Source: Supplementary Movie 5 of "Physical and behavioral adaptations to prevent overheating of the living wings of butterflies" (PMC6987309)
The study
The authors examine structures inside the wings of living adult butterflies, and how wings heat and cool. One part films scent pads: small pockets between unfused wing membranes, covered by modified scales, in males of some hairstreaks.

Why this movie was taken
It is the raw version, without highlighted hemocytes, of a recording from the white-M hairstreak, Parrhasius m-album. Butterflies were anaesthetised with CO2, scales were brushed off both wing sides, and the animal was fixed with wax to two microscope slides. Filming was through a microscope with a CCD camera; no stain or fluorescent marker is stated for this movie. Hemocytes (semitransparent blood cells) serve as natural tracers of hemolymph. The movie opens with a wing drawing (scent pad orange). In the last frame, a small overview at left outlines the scent pad in yellow dashes and a red box marks a region; a larger view is at right, dimmed outside a bright circle added in editing. On-screen text there gives the authors' interpretation; describe the image independently. Frame interval, playback speed and scale are not given.

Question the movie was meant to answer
Is there any movement of cells, fluid or tissue in and around the scent pad, and if so, where and with what pattern over time?

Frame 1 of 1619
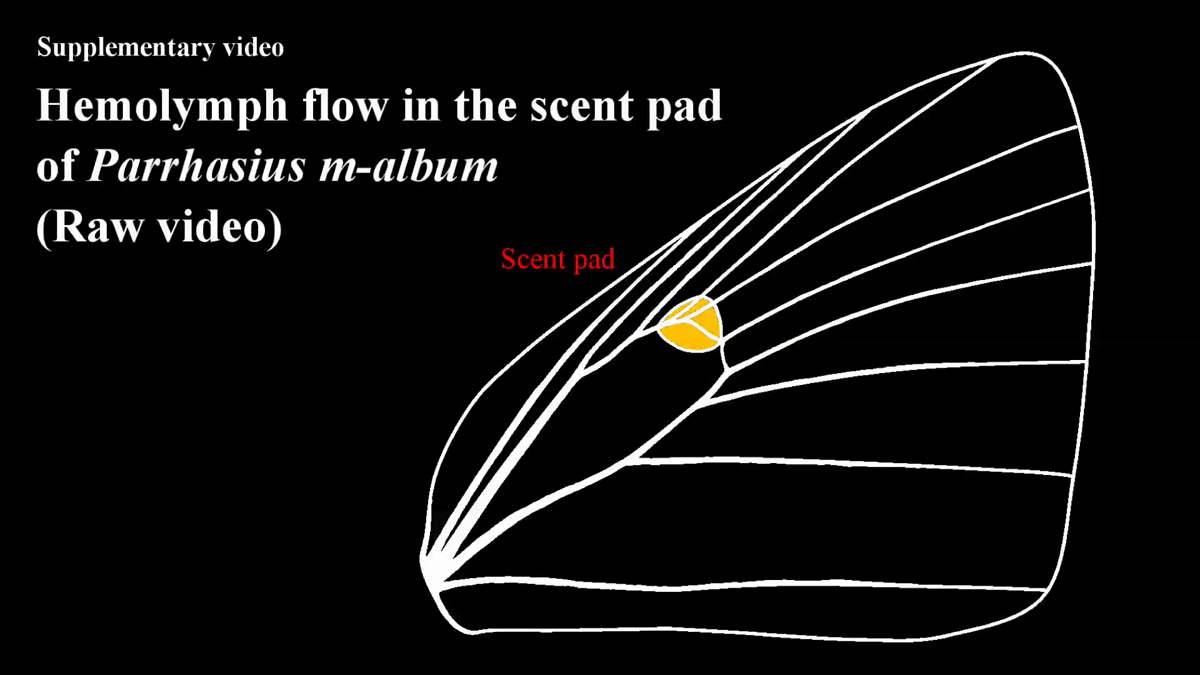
A male hairstreak's forewing is a living organ: two thin cuticle sheets are fused over most of the blade but separate along the veins, which carry hemolymph, tracheae and nerves. The scent pad is another unfused place, a pocket whose modified scales probably release male pheromone, so its living cells would need water, nutrients and precursors delivered by hemolymph. The drawing places the pad at the front, outer end of the discal cell, where veins branch and cross it, so hemolymph could plausibly enter from one vein and leave by another.

In other insects, thoracic pulsatile organs and the dorsal heart move hemolymph through the wings, and in Lepidoptera flow can oscillate as the heart reverses and tracheae change volume. The experiment asks whether hemocytes, drifting as natural tracers, move through the pad, and whether they glide steadily, reverse or advance in pulses. Rhythmic steps together with local tissue movement would favour a nearby pump; steps alone could be driven from the thorax. CO2 anaesthesia may alter the rhythm.

So far there is only a schematic of vein layout and pad position, with no living tissue in view. It gives the possible routes but no evidence of flow; the title's "hemolymph flow" remains to be tested against the recording.

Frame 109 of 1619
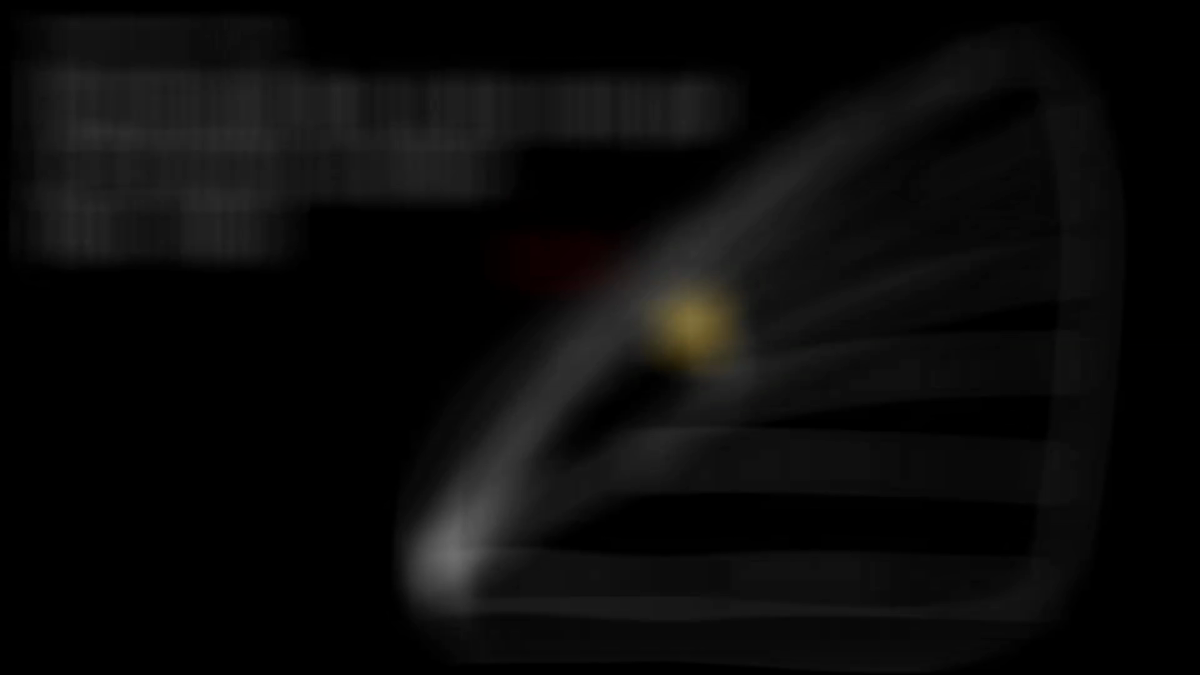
The living wing has still not appeared, so nothing about hemocytes, hemolymph or scent-pad tissue can be read from this interval. The drawing of veins and pad stays unchanged and then dissolves in an edited fade, so the softening and dimming around the pad are not tissue moving or fluid leaving.

The anatomical expectation therefore stands untested. If the pad is perfused, hemocytes should enter or leave where veins meet the pocket, and they should travel through its interior rather than only along veins passing above or below it. That distinction matters because a drawn overlap between veins and pad does not show that their lumens are connected. When the recording begins, the first useful evidence will be whether the cells share a direction and rhythm, and whether any surrounding tissue moves with them.

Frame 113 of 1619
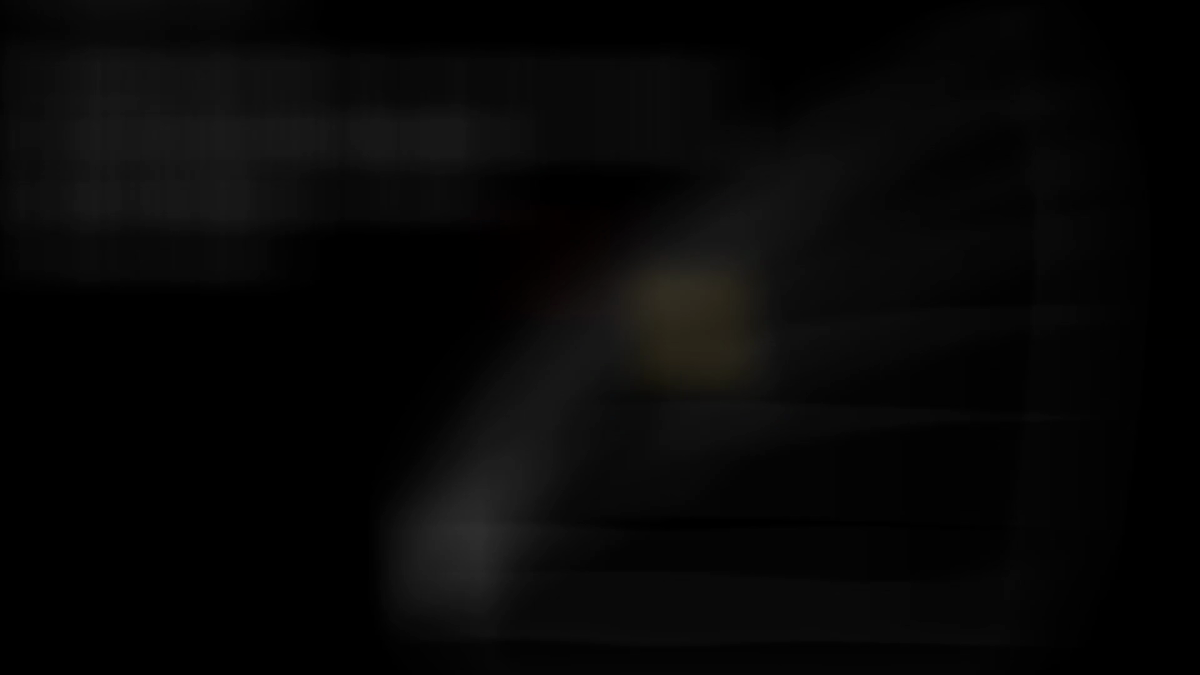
The butterfly's scent pad and hemolymph remain unobserved: the drawing of veins and pad is only finishing its edited fade toward black. The pad's apparent spreading into a blurred block, and the dimming of the vein outlines around it, belong to that transition and say nothing about a pocket swelling, emptying or contracting.

No hemocyte or living membrane is in view, so the question of whether the pad's lumen connects with the neighbouring veins stays where it was. This interval neither supports nor weakens perfusion of the pad, and it gives no baseline for rhythm, because any pulse can be judged only once cells can be followed in the recorded wing.

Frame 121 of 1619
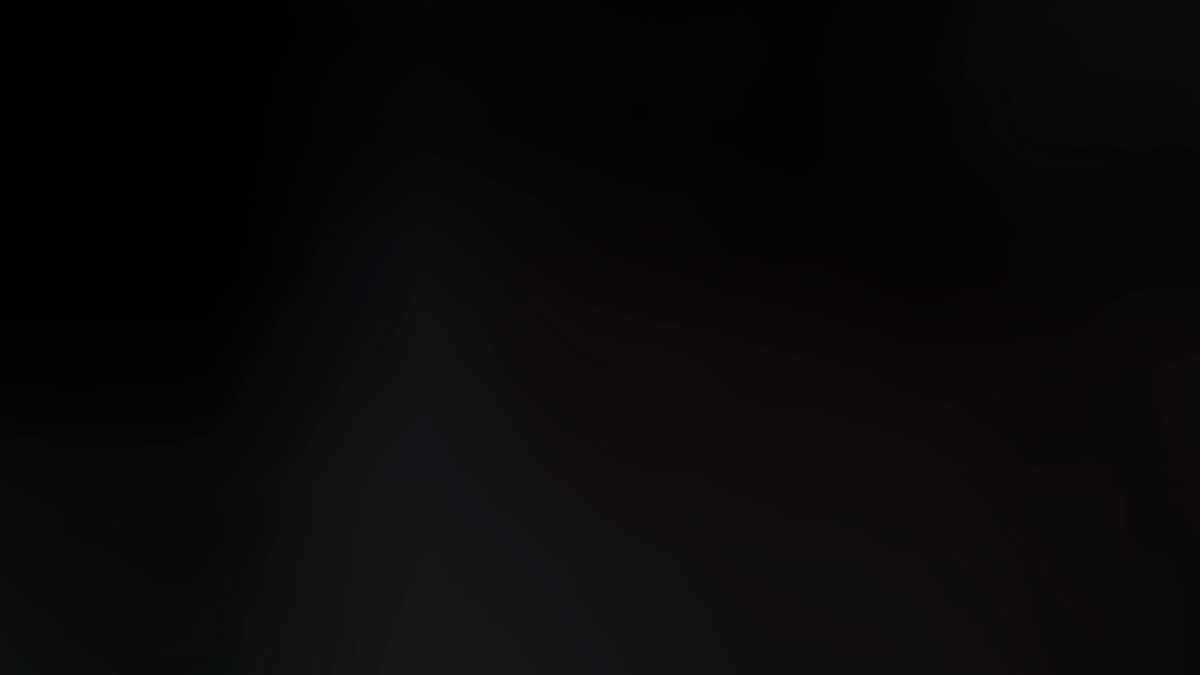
The living scent pad is still unreadable, although the drawing has gone and a different image, probably the recorded wing or an overview of it, is beginning to emerge from black. Broad, smooth differences in brightness and tint may come from the pad, bare membrane and remaining scales absorbing or scattering light differently, but at this level no vein wall, pad margin or hemocyte can be told apart.

The nested, layered bands are brightness steps in a nearly black fade, not folded membranes, tracheae or streamlines of hemolymph, and their sudden appearance is an edited change of scene rather than tissue moving. Flow through the pad therefore remains untested. As the image clears, the pad's boundary and connecting veins must be identified first, because a drifting cell shows perfusion of the pad only if its path lies inside that pocket.

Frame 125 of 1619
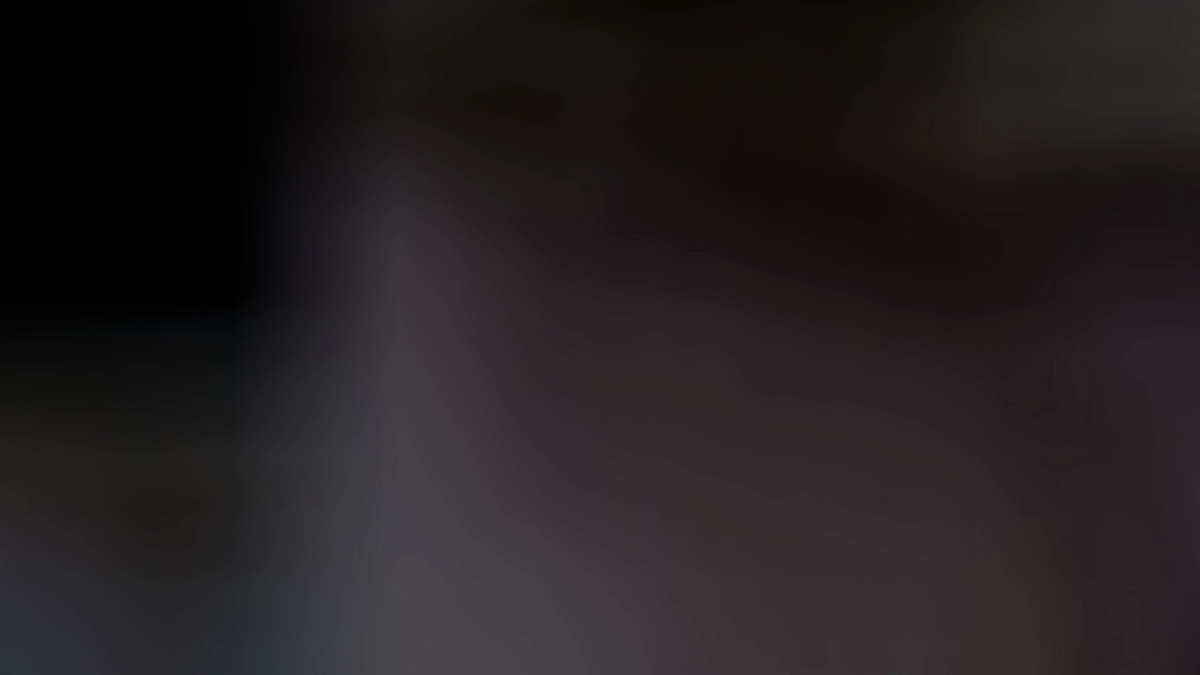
The wing tissue is still too blurred to read, so there is no evidence yet of whether hemolymph is moving through the scent pad. The whole scene is brightening together as the edited fade-in proceeds. That uniform rise is not a pocket filling with fluid or a membrane becoming more transparent. The layered bands seen earlier have smoothed into soft gradients, which supports reading them as fade steps rather than tissue layers.

Broad paler and darker areas now keep roughly the same arrangement as they brighten, so they probably reflect real differences in how parts of the specimen pass or scatter light. Bare cuticle membrane, remaining scales and the pad with its thicker cellular lining could all contribute, but without a sharp vein wall or pad margin I can't assign any area to one of them. No hemocyte can be resolved, so neither flow nor stillness can be inferred.

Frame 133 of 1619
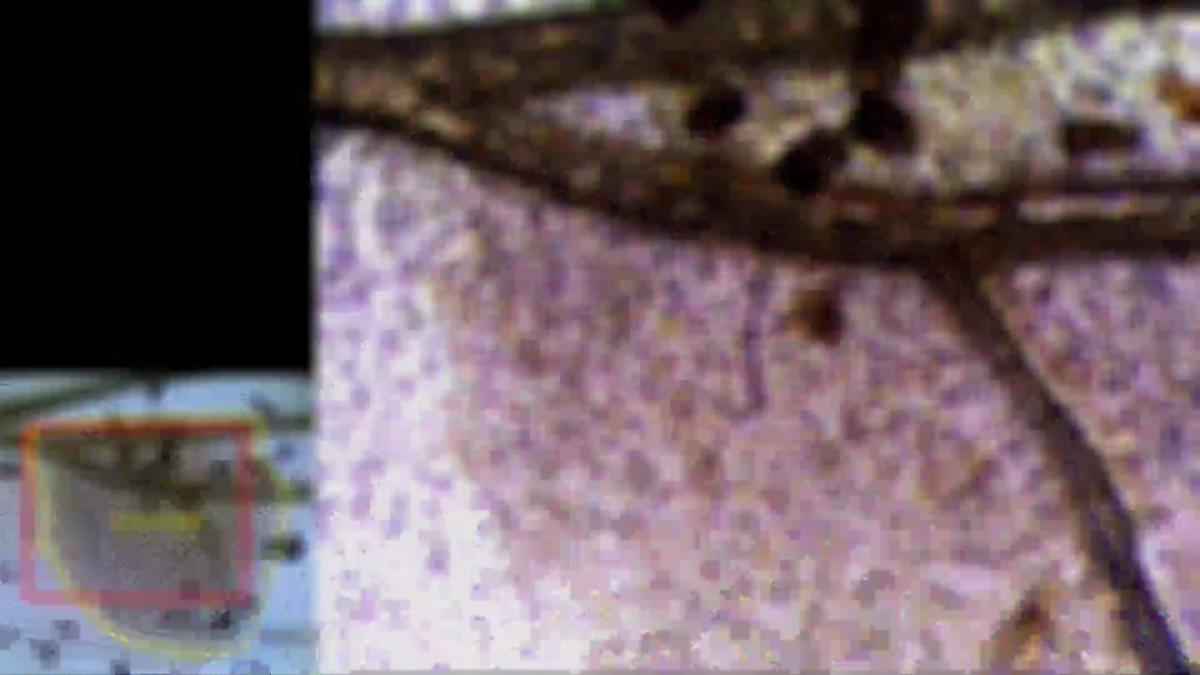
The scent pad is now in view as living wing: a broad, translucent pocket that spans a thick, forked vein, with an oblique branch running down across it toward the outer wing. The pad looks denser than the clear membrane at its edge, probably because light crosses two separated cuticle sheets with cells and fluid between them. This explains the pale and dark areas seen earlier: bare membrane, pad and veins. The veins are darkest, as expected of thick, sclerotised walls, and the overview places this field over most of the pad.

The dense speckling probably includes sockets left by the brushed-off scales, so single dots cannot yet be called hemocytes. The larger dark ovals are probably remaining scales. A fine, curved thread inside the pad could be a trachea or a membrane fold. All the change so far is the fade clearing, so the route is visible but flow is not yet shown.

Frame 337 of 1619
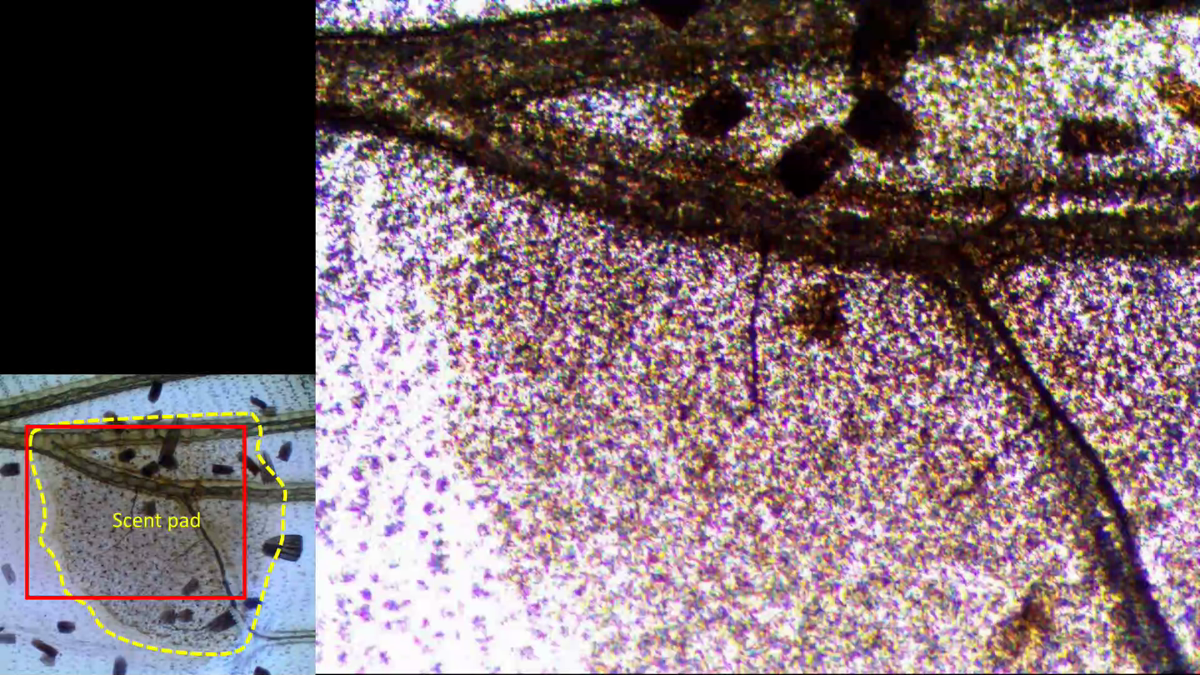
Hemolymph is flowing through the scent pad: semitransparent hemocytes slip across the fixed speckle, visible as small spots that brighten or darken the sockets they pass and shift a little further each time. They move outward and rearward, from between the forked veins and from the pad's inner side toward the oblique branch, with no sign of a reversal of the whole stream. The clear membrane outside the pad's inner margin shows no such travelling spots, so the hemolymph is confined to the unfused pocket, and the pad is a perfused space rather than a drawn overlap with veins. In the version of this recording with marked hemocytes, several dozen cells are marked at a time in the same places.

The pocket itself holds still. The veins, pad margin and stray scales keep their positions, so cells pass without sustained swelling of the wall. No pump is in view here.

More than one of the forked veins that cross the pad could supply it. The oblique branch shows a narrow dark line beside a fainter band, perhaps a trachea inside a thin-walled channel. The fine thread meets the main vein and runs nearly straight into the pad, which favours a small trachea bringing oxygen to living tissue.

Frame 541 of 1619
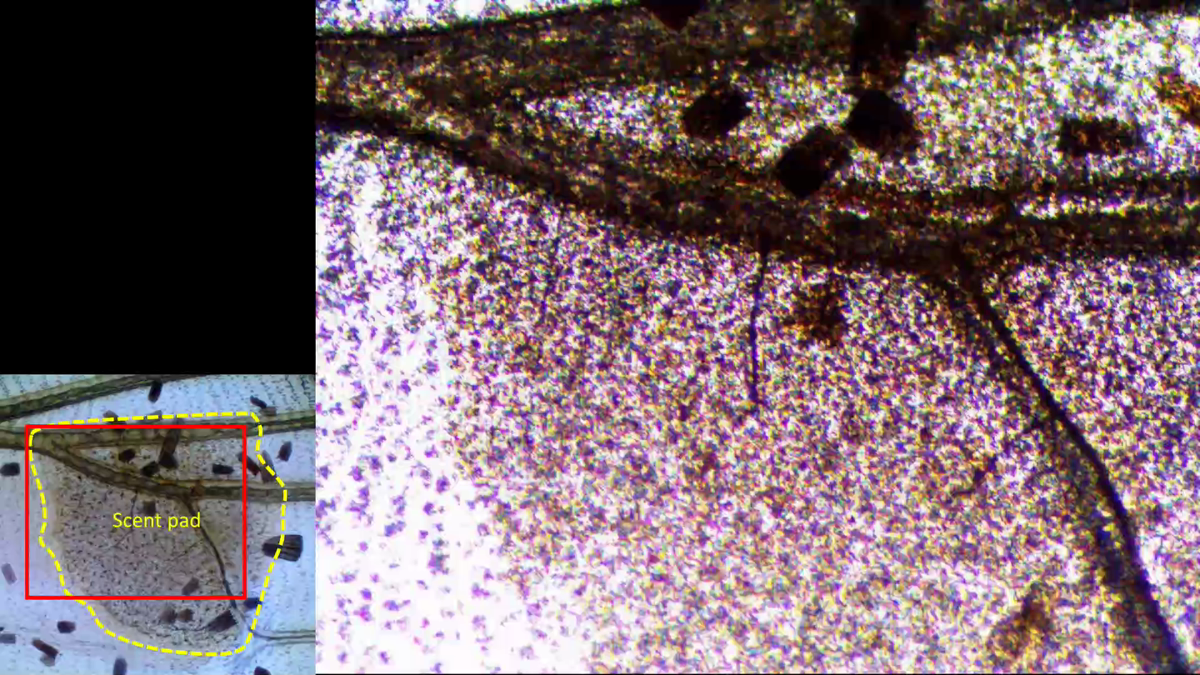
Hemolymph keeps streaming through the scent pad in the same direction, outward and rearward toward the oblique branch. Hemocytes still cross the triangle of pad between the forked veins and the main pocket below it, while the clear membrane beside the pad shows no travelling cells. A one-way stream through a pocket is what a through-route needs: an inlet near the forked veins and an outlet beyond the lower, outer edge of this field. In other Lepidoptera wing flow can be tidal, in all veins and then out again, but no such turn of the whole stream appears here.

The tissue around the cells stays put. The pad margin, the forked vein, the oblique branch and the fine thread keep their positions and widths, so the stream is not accompanied by a slow or lasting inflation of the pocket. A shallow pulse that shifts the membranes mainly in depth could escape this face-on view.

A second, fainter thread is now just discernible in the pad, running roughly parallel to the first from near the same vein. It is probably another fine trachea becoming easier to pick out, not a new structure. If so, the pad receives several air branches, as metabolically active tissue would need.

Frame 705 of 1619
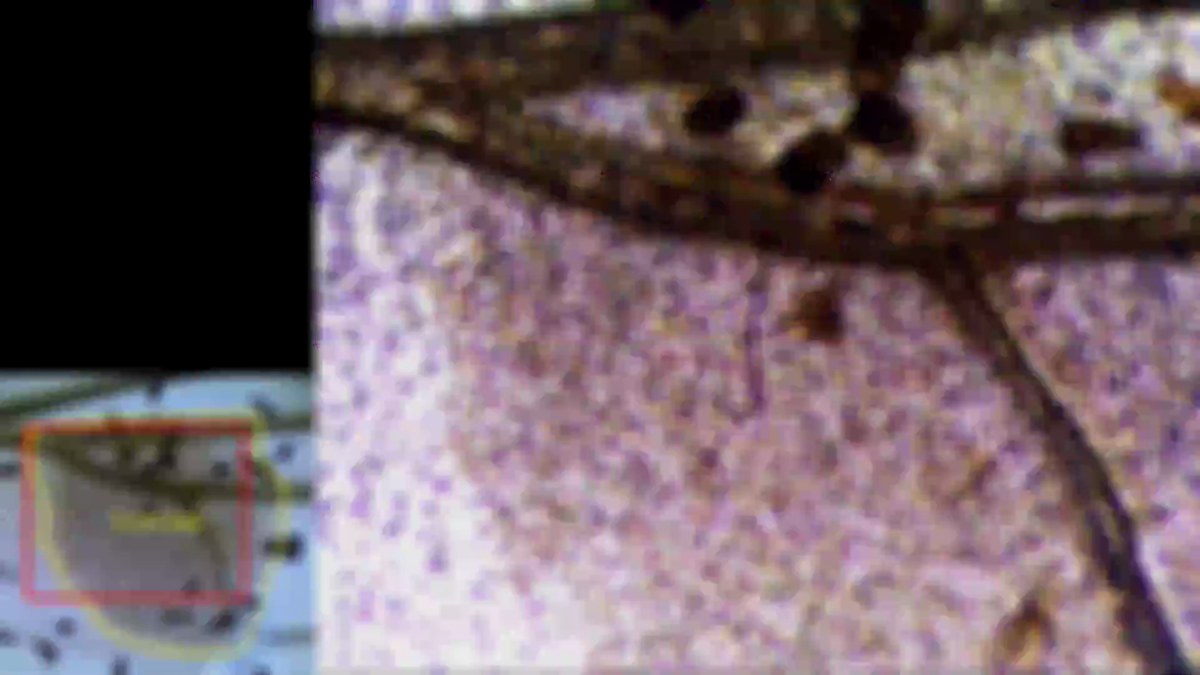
Hemocytes continue to drift through the scent pad on the same outward and rearward course, so the perfusion has lasted through this whole view without a visible reversal. Through the view their speed probably carries a faint ripple, a few percent, that repeats about every 23 frames. That hints at a pulsed drive, but it is too weak here to prove one, and no beating tissue lies in this field.

The pocket shows no sustained swelling, collapse or displacement: the pad margin, forked vein and fine tracheal thread keep their places while the cells pass.

The softening at the very end is not a tissue response, because the drawn outline and lettering blur along with the wing as an edited transition begins. In that blur the main vein shows a paler strip and the oblique branch looks like a greyer band with darker edges. This would suit tubes with a lumen, but blurring alone could produce it, so neither vessel can be said to have widened.

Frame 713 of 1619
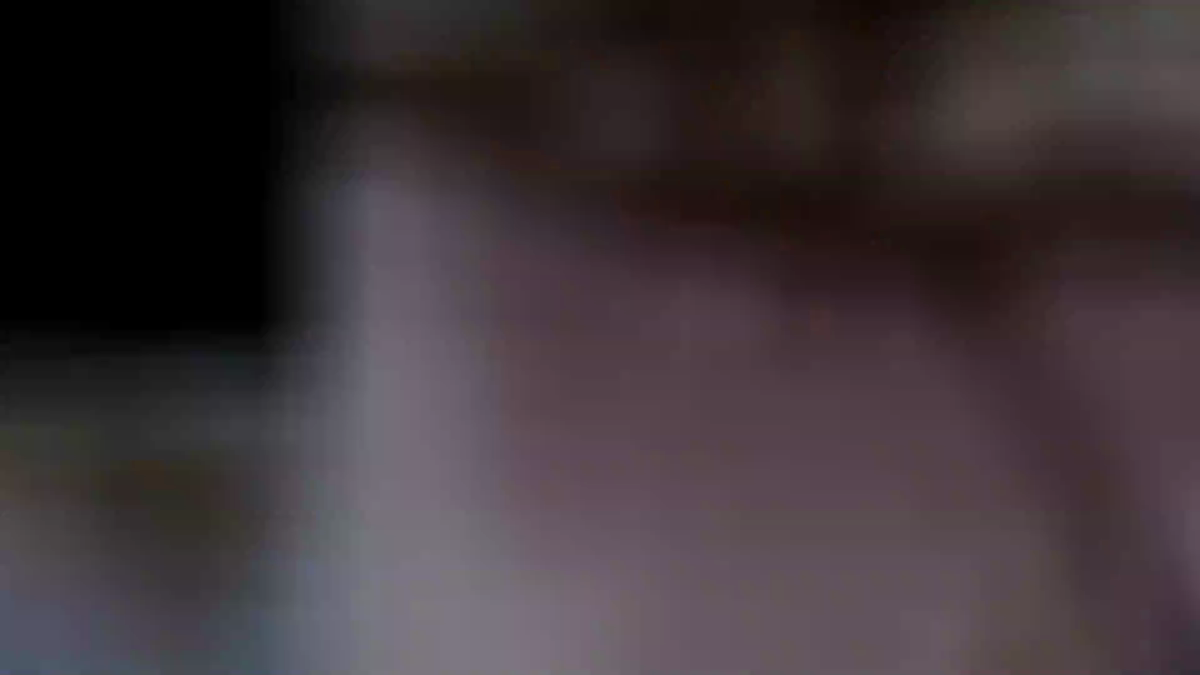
The scent pad gives no new sign of flow or movement, because the recorded wing is fading out: tissue, veins and the drawn outline of the overview lose detail and darken together. The loss of grain from the pad and the apparent widening of the oblique branch therefore do not mean that hemocytes have left, the pocket has emptied or a vein has dilated. The softening just before belongs to this edited transition too, so the paler strip in the main vein remains weak evidence for an open lumen.

This first view leaves the pad as a perfused pocket with a stable outline, probably supplied with air by fine tracheae. Hemocytes crossed it outward and rearward, from the region of the forked veins toward the oblique branch. The outlet and whatever drives the stream lie outside this field.

